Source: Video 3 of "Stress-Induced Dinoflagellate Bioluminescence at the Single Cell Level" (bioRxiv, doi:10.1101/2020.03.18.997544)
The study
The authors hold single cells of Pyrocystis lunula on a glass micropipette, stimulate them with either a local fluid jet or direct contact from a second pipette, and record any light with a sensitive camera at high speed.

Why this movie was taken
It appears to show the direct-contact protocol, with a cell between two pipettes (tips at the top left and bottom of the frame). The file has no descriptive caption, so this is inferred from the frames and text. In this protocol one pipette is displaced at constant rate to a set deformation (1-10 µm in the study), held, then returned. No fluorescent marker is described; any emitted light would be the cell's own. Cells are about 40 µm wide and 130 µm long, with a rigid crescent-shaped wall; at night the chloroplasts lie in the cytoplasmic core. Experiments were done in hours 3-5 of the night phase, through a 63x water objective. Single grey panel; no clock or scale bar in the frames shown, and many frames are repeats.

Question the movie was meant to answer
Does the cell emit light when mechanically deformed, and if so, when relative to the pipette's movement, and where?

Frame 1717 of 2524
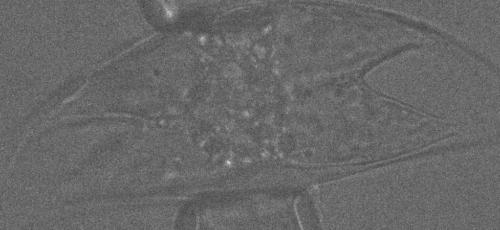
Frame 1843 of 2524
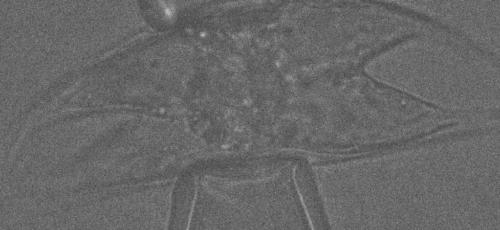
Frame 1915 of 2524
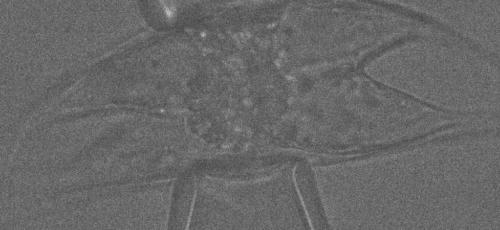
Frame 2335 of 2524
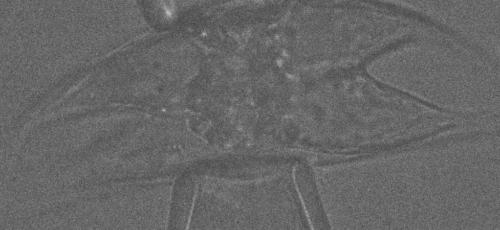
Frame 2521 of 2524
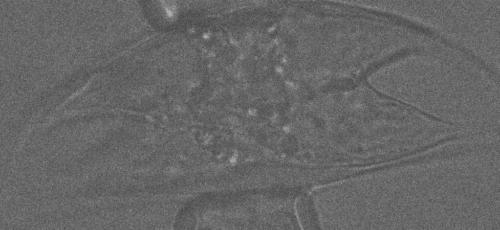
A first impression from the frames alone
Loading stops triggering light before release does: two dark squeezes are each followed by a glow on release. Frames: the first four cycles flash on both loading and release, and output falls steadily from the third flash. The fifth and sixth loading strokes are dark, yet each following release gives a faint local glow. The pipette's rest and hold positions look unchanged across cycles, so the imposed stroke has not obviously shrunk. By the notes' onsets (67, 279, 503, 708, 937, 1137, 1367, 1567), release flashes follow the previous onset after about 200-212 frames and loading flashes after about 224-230. Recovery time before release is therefore not longer, so short rest does not explain why loading fails first. Simple monotonic loss of luciferin also does not predict dark, then light, then dark, then light. Inference: loading and release may use partly different triggers (wall indentation versus rebound, membrane compression versus tension, direction of cytoplasmic flow), or release may produce the larger or faster local strain. A long dark hold that primes the release response is another possibility.

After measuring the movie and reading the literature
Tired glowing cell answers release, not squeeze
In one glowing alga squeezed and released six times, the last two squeezes gave no light while the last two releases each gave a faint local glow, but those releases also followed about twice as long a time without light, so it is not known whether direction or rest made the difference.

What could not be tested comes first. This is one cell, and in the four strokes that matter, direction and rest time changed together; no other movie repeats the protocol.

One Pyrocystis lunula cell is squeezed and released six times by a pipette whose stroke and speed are the same in both directions. The first eight strokes each give a flash, shrinking from about 130 to 13.6 grey levels. Then the fifth squeeze is dark, the fifth release glows (3.3), the sixth squeeze is dark and the sixth release glows (1.5). At matched pipette positions the two dark squeezes leave +0.21 and +0.13, where the fourth squeeze gave +17.3. The first value lies about 3 standard errors above zero and fits a decaying tail. Local maxima are 1.1-1.3 against nulls of 0.8-1.0, and 9.5 and 12.9 for the releases. The last glows are patchy, the sixth mostly a single focus. So the observation is real.

Loading failed after a warning. Light began 7, 20, 28 and 31 frames into the four lit squeezes, against 10-16 frames for all six releases. The fourth squeeze still gave 21.6 and the next nothing, which looks like a missed trigger (inference; no calcium or voltage was recorded).

The reader said that recovery was not longer before the release glows. It was: about 414 frames since the last light, against 200 before each dark squeeze. A tiring cell that answers every second stroke would look the same. The source's Fig. 3a ends with doubled spacing between flashes; if that trace starts with a squeeze, squeezes survive there, against a release preference.

Contact also differs. In three of three late squeezes the cell moves only after about 11-13 px of pipette travel; in three of three late releases it moves almost at once. I first took this to mean weaker deformation on loading, but 16 landmark pairs give overlapping ranges, and the dark fifth squeeze deformed the core more than the lit fourth. Late contact does not remove the whole lag by left-wall travel, but the right wall and fork disagree in cycle 2 and cycle 1 runs the other way.

The paper reports that light on loading implies light on unloading, blames luciferin exhaustion and models loading only. Release-only light is compatible with this but unreported. My reading: fatigue with slow recovery, loading being the slower trigger for reasons unknown. Separate sensors remain possible, not shown.

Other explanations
(a) 2:1 capture with arbitrary direction (about 25%). For: recovery times; source Fig. 3a's last two flashes are spaced about 2 s after about 1 s spacing; if its first slot is a loading stroke, the survivors are loadings, the opposite preference. Against: loading lag in cycles 3-4 at equal recovery; Fig. 3a slots are unlabelled and its gaps are flat lines. (b) Different loading and release sensors, or direction-dependent trigger (about 17%). For: as a fraction of left-wall travel, light began at 0.86, 0.97, 0.97 in L2-L4 against 0.42, 0.59, 0.59 in R2-R4, so late contact is not the whole lag. Against: other landmarks do not agree in cycle 2 (right wall L2 0.66 vs R2 0.70; fork L2 0.66 vs R2 0.87); cycle 1 runs the other way (L1 7, R1 10 frames); peak size did not favour release before failure (successive ratios R2/L2 0.52, L3/R2 0.89, R3/L3 0.70, L4/R3 0.73, R4/L4 0.63). (c) Hold-induced priming (about 4%): hold and rest are equal, so not separable. (d) Steady luciferin loss alone (under 3%): does not give dark-lit-dark-lit. (e) Artefact (under 2%): excluded by matched-position maps and nulls.

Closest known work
Nearest: the source preprint 10.1101/2020.03.18.997544 (opened in full): same protocol, loss of light with repetition, possibly the same dropout plotted in Fig. 3a; left as new is that the strokes answered last are identified as releases, in 1 cell. PMC9263131 (passages read): dinoflagellate device under cyclic loading-unloading, light falls with cycle number, recovers in 30 min, and in manual pressing rises on compression and falls on release; population, no per-stroke failure. PMC13240182 (passages read): cyclic compression of cell-laden gels, number of emitting cells by strain and rate; no directional result in the passages read. PMC7084563 (passages read): review of the trigger chain. PMC10588950: not available. PMC5298346, PMC12486207, PMC13103706: search openings only. Older Pyrocystis electrophysiology is outside the open collection, so prior reports of fatigue or refractoriness cannot be excluded.

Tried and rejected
Pipette drift or speed mismatch: none. Hidden emission in L5/L6: at most +0.21. Reader's claim that recovery before the release glows was not longer: wrong, 414 vs 200 frames. My own first claim that loading deformed the core clearly less (single landmark pair): withdrawn after 16 landmark pairs gave overlapping ranges. Bottom-block brightness in a check: contaminated by texture moving, not used. Global-template tracking failed in early cycles and was replaced. Left-wall patches in R5-R6 have low correlation (0.27-0.46) and are not relied on. L1/R1 peaks clipped; only every fifth frame available.

